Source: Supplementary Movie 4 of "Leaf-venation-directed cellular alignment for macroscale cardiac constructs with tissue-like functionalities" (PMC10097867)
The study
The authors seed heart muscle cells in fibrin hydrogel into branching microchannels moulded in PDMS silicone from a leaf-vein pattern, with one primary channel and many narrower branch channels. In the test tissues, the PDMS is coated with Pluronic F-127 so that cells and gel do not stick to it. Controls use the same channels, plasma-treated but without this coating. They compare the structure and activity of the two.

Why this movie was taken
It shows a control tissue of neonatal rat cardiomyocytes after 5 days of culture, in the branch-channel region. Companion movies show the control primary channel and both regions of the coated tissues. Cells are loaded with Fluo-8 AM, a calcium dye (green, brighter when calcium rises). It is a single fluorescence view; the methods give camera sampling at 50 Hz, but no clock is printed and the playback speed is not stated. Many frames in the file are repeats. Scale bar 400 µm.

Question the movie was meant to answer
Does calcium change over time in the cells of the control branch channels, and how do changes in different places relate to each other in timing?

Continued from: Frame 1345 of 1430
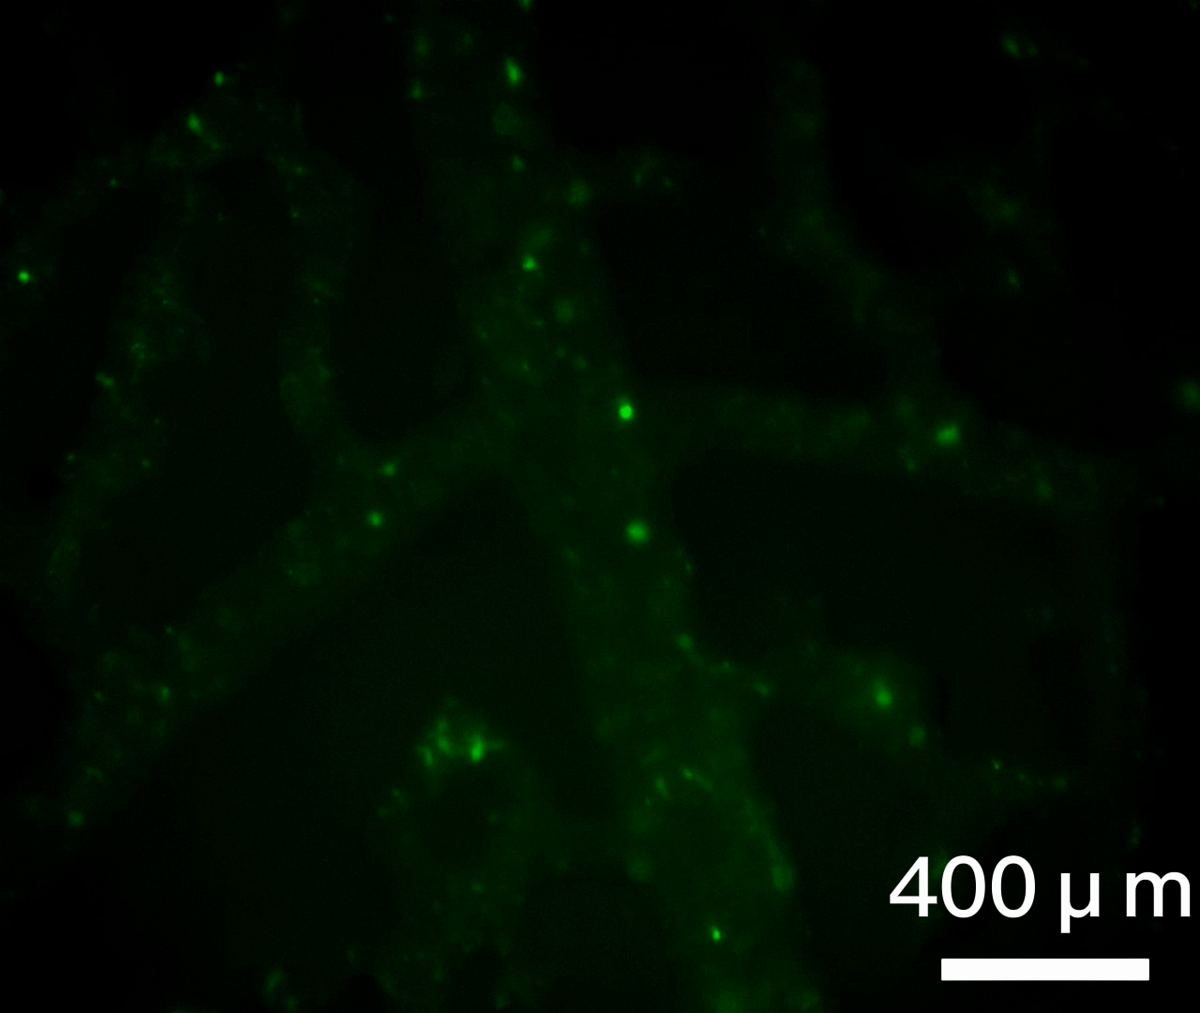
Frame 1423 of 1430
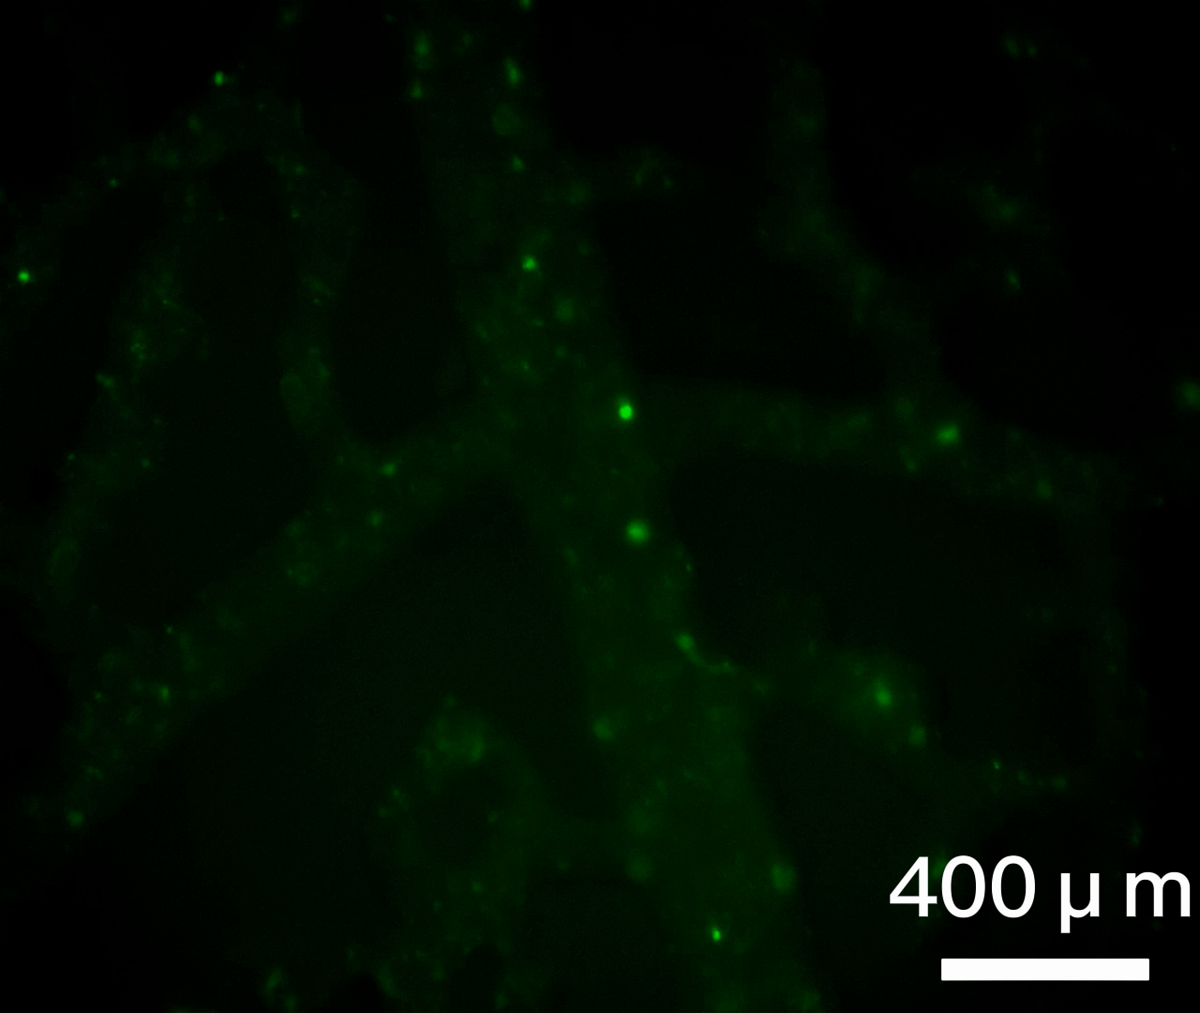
The far-end group of the oblique branch fires again, with mid-branch cells rising about three images ahead of it. The two have fired within three images of each other in all six rounds, although which leads has changed, so a local link with a shifting pacemaker is likely there. Calcium then clears over several images. The narrow-branch patch stays quiet, and its last firing preceded this one by a clearly longer gap than in earlier patch-then-far-end sequences. A link with a fixed delay would not stretch like that, so the patch is probably paced separately. The far-end group led the outer-left, loop and central islands last round; now it follows all three.

The looped-branch cluster and central group lose most of their raised Fluo-8 signal by mid-interval, and the loop keeps fading. The patch's close neighbour recovers more slowly. Late on, the wall-hugging cell and its process fire; the lower-right island has not followed, but the movie ends before its usual lag has passed. A left-margin central cell also rises.

Near its end, the movie still shows recurrent, locally shared beats without a tissue-wide rhythm, probably reflecting poor coupling between islands.

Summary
Cardiomyocytes in the uncoated branches fire repeated calcium transients as small, separate islands and single cells. In heart muscle generally, calcium entry triggers sarcoplasmic reticulum release, then SERCA and sodium-calcium exchange clear it. The quick Fluo-8 rises and slower falls here fit that cycle. No clock is printed, so frame numbers stand in for times; about 200 distinct images fill the file, one every seven frames or so.

The looped-branch cluster is high at frame 1, fades, and fires again by 229, 544, 943, 1138 and 1345. The wall-hugging cell fires throughout, every 84 to 123 frames. The lower central group brightens along both margins by 208, and by 322 and 544 the outer-left island lights up along hundreds of micrometres. The right-hand branch and the branch joining it from above share a faster beat, every 42 to 51 frames over roughly 700 µm, until it stops after about 415. Pairings of islands change: loop and outer-left match by 544 but separate by 943. Patchwork firing persists to 1423.

Cells within an island probably share gap junctions or a pacemaker, while excitation seems to fail between most islands. Neither coupling nor contraction was measured.

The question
Yes, calcium changes over time, repeatedly, in many control-branch cells. Neighbours within an island often rise nearly together (208, 544), but separate islands keep shifting order, and no wave or beat crosses the tissue. Loop and outer-left illustrate this: matched by 544, separated by 943, order reversed by 1138. Some local relations do hold: the right-branch cells until about 415, the narrow-branch patch and its junction partner about one image later at all six firings, and the oblique branch's middle and far end, always within three images of each other though the leader changes.

The movie answers clearly that activity is recurrent and not tissue-wide. In the companion movie of coated branches, by contrast, nearly all active sites rise together. Timing is answered only partly: repeated frames and unknown playback speed prevent rates, true delays or conduction velocities, and the cause of asynchrony is untested.

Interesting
1. The junction partner clears calcium more slowly than the patch it fires with. The two may share a trigger but differ in SERCA or exchanger activity, or in cell type or dye load. I am fairly sure of the difference, unsure of its cause. Fit decay times, stain for cardiomyocyte and fibroblast markers, and inhibit SERCA.

2. The lower-right island follows the wall-hugging cell by three to four images at four of its seven firings (379, 694, 994, 1201), somewhat more than chance would give, but most of the cell's firings draw no response. This could be intermittent conduction through the process or drifting pacers; confidence is low. Stimulate the cell, cut its process, or block gap junctions or contraction.

3. Some cells drop out. The shared right-branch rhythm fails after about 415 and the lower part of the looped branch is silent after about 400. Several bright round cells stay steady, but a pair near the lower left edge fade from about 265, and the one in the lower-right island from about 1140. The losses are clear; death or dye leakage is a guess, supported by loss of calcium fluorescence in killed cardiac cells [PMC7771078]. Use a viability stain, a ratiometric calcium dye and connexin-43 labelling.

